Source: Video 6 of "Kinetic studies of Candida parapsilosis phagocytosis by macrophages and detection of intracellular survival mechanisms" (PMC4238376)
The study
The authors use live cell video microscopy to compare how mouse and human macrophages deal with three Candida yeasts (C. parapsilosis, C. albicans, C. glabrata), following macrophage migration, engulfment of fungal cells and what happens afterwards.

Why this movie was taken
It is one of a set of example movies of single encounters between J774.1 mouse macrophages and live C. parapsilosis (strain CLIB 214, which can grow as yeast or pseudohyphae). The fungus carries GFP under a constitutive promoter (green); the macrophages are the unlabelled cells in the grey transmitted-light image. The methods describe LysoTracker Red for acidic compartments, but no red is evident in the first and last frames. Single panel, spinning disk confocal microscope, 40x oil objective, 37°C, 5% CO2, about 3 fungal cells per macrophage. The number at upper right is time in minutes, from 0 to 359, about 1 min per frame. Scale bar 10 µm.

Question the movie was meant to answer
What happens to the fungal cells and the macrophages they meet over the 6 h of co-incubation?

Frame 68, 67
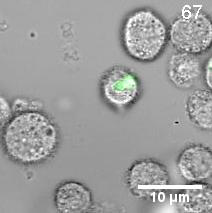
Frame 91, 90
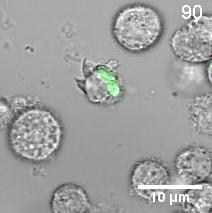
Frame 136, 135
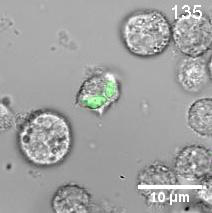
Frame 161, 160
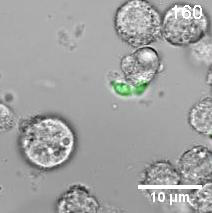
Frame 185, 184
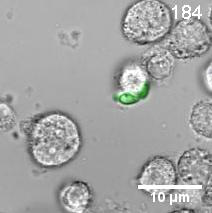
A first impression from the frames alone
A folded mother-daughter chain leaves a living macrophage within about two minutes. Frames show: host material borders the fungus at minute 137, the mother's tip breaks through at 138, and the chain lies outside by 139. By 143 it has moved to a different flank of the host, so the host or its cortex turned during or just after exit. The host stays intact and ruffles. Known: non-lytic expulsion occurs in other yeasts, and the authors' caption calls this exocytosis. Inference: the speed fits sudden phagosome-plasma membrane fusion or the opening of an already open pocket. The host's turning could have levered the bent chain out. The possible coupling between turning and exit is the less explained part.

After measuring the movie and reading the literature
Yeast pair slips out of a living macrophage
In one cell, a budding pair of Candida parapsilosis cells that had looked enclosed for about two hours came out at the side of a living mouse macrophage within about two minutes and stayed beside it; the authors already show this event, and whether the macrophage turned to push the pair out could not be measured.

This rests on one exit from one macrophage. Two things the explanation needs cannot be tested in this movie: whether the fungus was in a sealed compartment, and whether the host turned.

A small J774.1 macrophage holds a Candida parapsilosis mother and daughter for about two hours. From about frame 10 the fungus looks enclosed and tumbles with the cell, crossing its interior and then settling along its edge. At clock 137 host material borders the pair. At 138 the mother's tip protrudes on the left. At 139 the pair lies along the left flank, the mother and her bud leading.

The change is abrupt. Smooth background around the fungus stays at or below 0.172 in 100 of 100 earlier frames, then reaches 0.32; a free yeast averages 0.69. The pair moves 22.7 pixels in that minute, the largest of 316 steps. A smaller mask in that frame may add to it, but the two-minute displacement is still about 21 pixels. The large neighbour hardly moves. So the exit is real.

The same measure also speaks against overreading. In 64 of 218 later frames the background falls back into the earlier range, and 21 of 218 are as bright as enclosed fungus, because the pair touches or overlaps the host. An enclosed look in one plane therefore does not prove a sealed phagosome.

The flank change is real but was mistimed: it happens during exit, between clock 137 and 139. Host turning is not shown. Granules give no rotation peak, although an artificial 70-degree turn is recovered, and the ruffle and spikes do not travel round with the fungus. Sliding mother-first along the edge gives the same picture.

The host stays intact and moving, so this is not lysis. The pair is not released: it stays beside or on the host to the last frame, sometimes across a small gap. Expulsion from a closed phagosome is the best reading, about 70%; a reopened pocket, or a fungus lying over or under the host, remain possible.

None of five other movies shows another expulsion in the frames sampled.

The authors report this event: Figure 9E shows this cell at minutes 138 and 142. Tip-first expulsion of C. albicans from the same cell line was known, as was exit within about 1-2 minutes for Cryptococcus. What is left is one cell's timing, path and lasting contact, of low interest without faster three-dimensional imaging and more events.

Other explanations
1. Incompletely closed pocket that reopened (about 18%). For: from frame 128 the chain lies just under the host edge; the pair never truly leaves; no seal marker. Against: about two hours of apparent enclosure, with the chain crossing the cell interior at frames 50-64.
2. Fungus lay on top of or under the host and slid off (about 11%). For: later overlap with the host reproduces the enclosed appearance. Against: it tumbles with the host in many orientations with host material around it in the frames viewed.
3. Host turning levered the bent chain out (under 10%; an add-on to any of the above, so not part of the sum). For: the chain sweeps roughly 100-145 deg around the host centre. Against: ruffle and spikes do not travel with it; granule test gives no peak; sliding mother-first along the edge accounts for the sweep.
4. Stage jump or spliced frames (about 1%). Against: large neighbour shifts under 0.7 px at frames 137-142 and frame differences are ordinary.

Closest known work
Nearest: PMC4238376 (opened; source): the same event in the same cell, called exocytosis. Left as new: only a one-cell timing, the path along the edge and the lasting contact.
PMC3430864 (opened, Bain 2012): C. albicans expelled from J774.1, tip-first, both survive. Differs: a hypha, about 40 min, complete expulsion, under 1% frequency.
PMC2920849 (passages opened, Johnston and May 2010): Cryptococcus moves and exits within about 1-2 min without an actin rise at expulsion. Differs: different yeast, moves away afterwards.
PMC5900056, PMC9302974 (search abstracts only): Cryptococcus vomocytosis.
PMC10581180 (search abstract only): hyphal folding in C. albicans phagosomes.
PMC9589029 (keyword search of the text, no match).

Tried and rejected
Host-granule rotation: the first version segmented the large neighbour from frame 137 on and is discarded; the corrected version has a working synthetic control but no peak in the real frames, so turning is untestable here, not disproved. Fungal rim darkness did not separate inside from outside. The background metric overlaps in 64 of 218 later frames, so it dates the change but does not prove enclosure. Repeated frames: none. Stage shift: none that could explain the step. Second expulsion in Videos 2, 4, 5, 7, 8: none in sampled frames. Three searches aimed at C. parapsilosis expulsion or a related yeast gave the source paper as the only direct match.

